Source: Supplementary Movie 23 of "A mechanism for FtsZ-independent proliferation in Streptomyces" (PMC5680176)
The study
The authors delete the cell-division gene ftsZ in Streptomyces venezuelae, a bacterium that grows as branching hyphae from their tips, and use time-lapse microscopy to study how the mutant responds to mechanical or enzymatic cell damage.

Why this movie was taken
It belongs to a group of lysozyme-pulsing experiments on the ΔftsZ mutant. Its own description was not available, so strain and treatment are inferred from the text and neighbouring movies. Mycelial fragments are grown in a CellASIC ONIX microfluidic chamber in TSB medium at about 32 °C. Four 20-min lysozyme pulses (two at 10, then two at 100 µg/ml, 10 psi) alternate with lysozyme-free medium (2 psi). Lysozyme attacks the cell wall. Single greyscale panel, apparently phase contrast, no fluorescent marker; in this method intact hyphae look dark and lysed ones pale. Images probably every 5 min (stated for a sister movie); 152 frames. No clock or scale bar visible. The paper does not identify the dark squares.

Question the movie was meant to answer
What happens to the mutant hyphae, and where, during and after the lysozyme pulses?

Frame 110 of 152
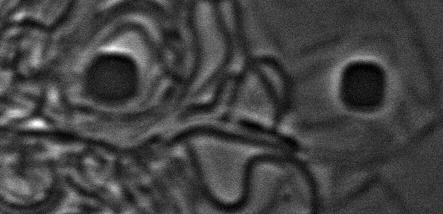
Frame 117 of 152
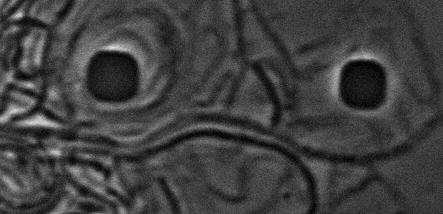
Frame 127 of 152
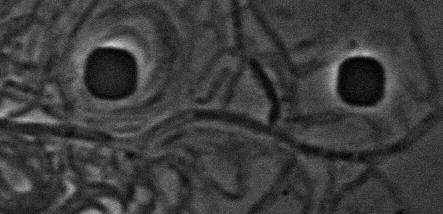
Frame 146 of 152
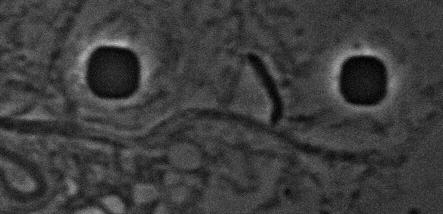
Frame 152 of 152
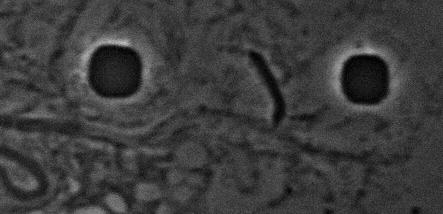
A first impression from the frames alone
One complete side branch outlives its parent and probably had to be closed only at its base. Seen: the trunk beyond this site and the neighbouring central hypha empty at frames 108-109, and most hyphae around it by frame 115. This branch stays dense with abrupt ends to frame 152. It is kept along essentially its whole length, so one end is probably its own old tip. Inference: a single barrier at the branch base would be enough. Known: FtsZ cross-walls should be absent in a ΔftsZ strain, and cross-membranes have been reported in an ftsZ null of S. coelicolor (PMC4990651). Either a barrier already existed or the membrane sealed during damage. The base of a young branch is a specific place to look.

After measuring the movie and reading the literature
Side branch survives its lysed parent, already published
When an enzyme bursts a colony of a bacterium that should lack cross-walls, one short side branch of at least twelve in the clear part of this field stays intact, and the paper's authors already show this same branch with an arrow and suggest that such branches reseal at their narrow base.

Streptomyces grows as connected tubes. Without FtsZ it should lack cross-walls, so one puncture ought to empty much of the colony. Does one short branch outlast its parent, and did it need closing only at its base?

First, what is untested. Phase contrast cannot show a membrane at the branch base, say when it formed, or show whether the branch exchanged contents with the trunk.

The observation holds for one branch. A bud appears on the trunk at frames 64-66, runs beside the right-hand hypha and reaches the left one by frame 74. The trunk beyond the site and the upper right-hand hypha lose their contents between frames 107 and 109, and the left hypha between 111 and 114. The branch never pales; its dark span is 70-74 pixels at frames 111-118 and 72-81 pixels at 120-152, about 5 µm.

Several results narrow the claim. Only 1 of at least 12 branches in the clear part of the field survived (eye count), so a narrow base was not enough in general. The trunk at the base stayed dark until about frame 112. The emptied trunk beyond the site darkened again from about frame 113 and then faded, for reasons I do not know. The survivor did not regrow in about 200 minutes, so persistence is shown, not viability.

Dark survivors occur in 4 of 4 other mutant pulsing movies that I opened, all selected by the authors. A branch kept from base to tip is clear in one (Movie 20, checks, which also regrows from both ends), consistent in one (Movie 22) and unresolved in two (Movies 24 and 26). Movie 26 may not fit, since its survivor is a bent stretch within a network. A wild-type branch is also kept (Movie 30), where cross-walls are available.

The finding is already in the source paper. Supplementary Fig. 5b arrows this exact bud and surviving rod: 'survival of an individual branch'. The text says that survivors in Movies 22-26, where their nature was clear, were bounded by a tip and a branch site, and that the tip is a natural closure while the other end is narrow. Fig. 5 draws resealing at the base.

The main alternative, a membrane present beforehand, follows PMC4990651 and PMC4909990; the source authors argue against it. Shelter or chance may also have decided which branch lasted. I judge the observation real, closure at the base likely for this one branch but unproven, and the novelty nil.

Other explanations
(1) A pre-existing cross-membrane at the base. FOR: cross-membranes in a S. coelicolor ftsZ null (PMC4990651); FRAP-impermeable ones in Streptomyces (PMC4909990). AGAINST: authors saw none in unlysed hyphae, and ΔftsZ colonies usually lyse in one step under continuous lysozyme. About 20%; not separable here.
(2) A dark but dead or non-growing branch. FOR: no regrowth to f152; the paper notes colonies that stop growing yet stay dark. AGAINST: survivors regrow in Movies 20, 24 and 26. About 35%; compatible with closure at the base.
(3) Chance or shelter: local exposure to lysozyme or compression, rather than the base, decided survival. FOR: 1 of at least 12 branches survived; the paper itself proposes that sheltered or compressed hyphae lose less. About 30%; may act together with closure.
(4) An overlying unrelated hypha or branch of the left hypha. AGAINST: tracking and the authors' arrow. About 5%.
(5) Contrast artefact from clearing neighbours: explains part of the darkening, not the lasting rod. About 3%.
(6) Residual ftsZ. AGAINST: PCR checks and no visible cross-walls. About 3%.
These are not mutually exclusive and do not add to 100%.

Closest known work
PMC5680176 (source paper, opened): the same branch and the same reading; it favours resealing over a prior membrane barrier. Nothing of the finding is left as new. PMC4990651 (opened, passages): cross-membranes in a S. coelicolor ftsZ null suggested to prevent loss of contents; differs in that barriers exist beforehand and no branch-base survivor appears in the passages read. PMC4909990 (opened, passages): impermeable cross-membranes offered as why ftsZ-null hyphae do not bleed to death; again no branch-base survivor in the passages read. PMC8748795 (opened, passages): sepX mutant of S. venezuelae lacking cross-walls, with frequent lysis; no branch survivor in the passages read.

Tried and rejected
CORRECTION to my first version: the whole-field movie I opened is Movie 26, not Movie 21, so it is a separate event. Template registration on the pillar hit its search limit, so the branch profile used stepwise local alignment. Growth of the survivor (72 to 81 px) was judged too small. An origin from the left hypha was rejected by tracking. Closer views of Movies 22, 24 and 26 did not add a clear base-to-tip case. Searches 22 and 33 found no closer paper.

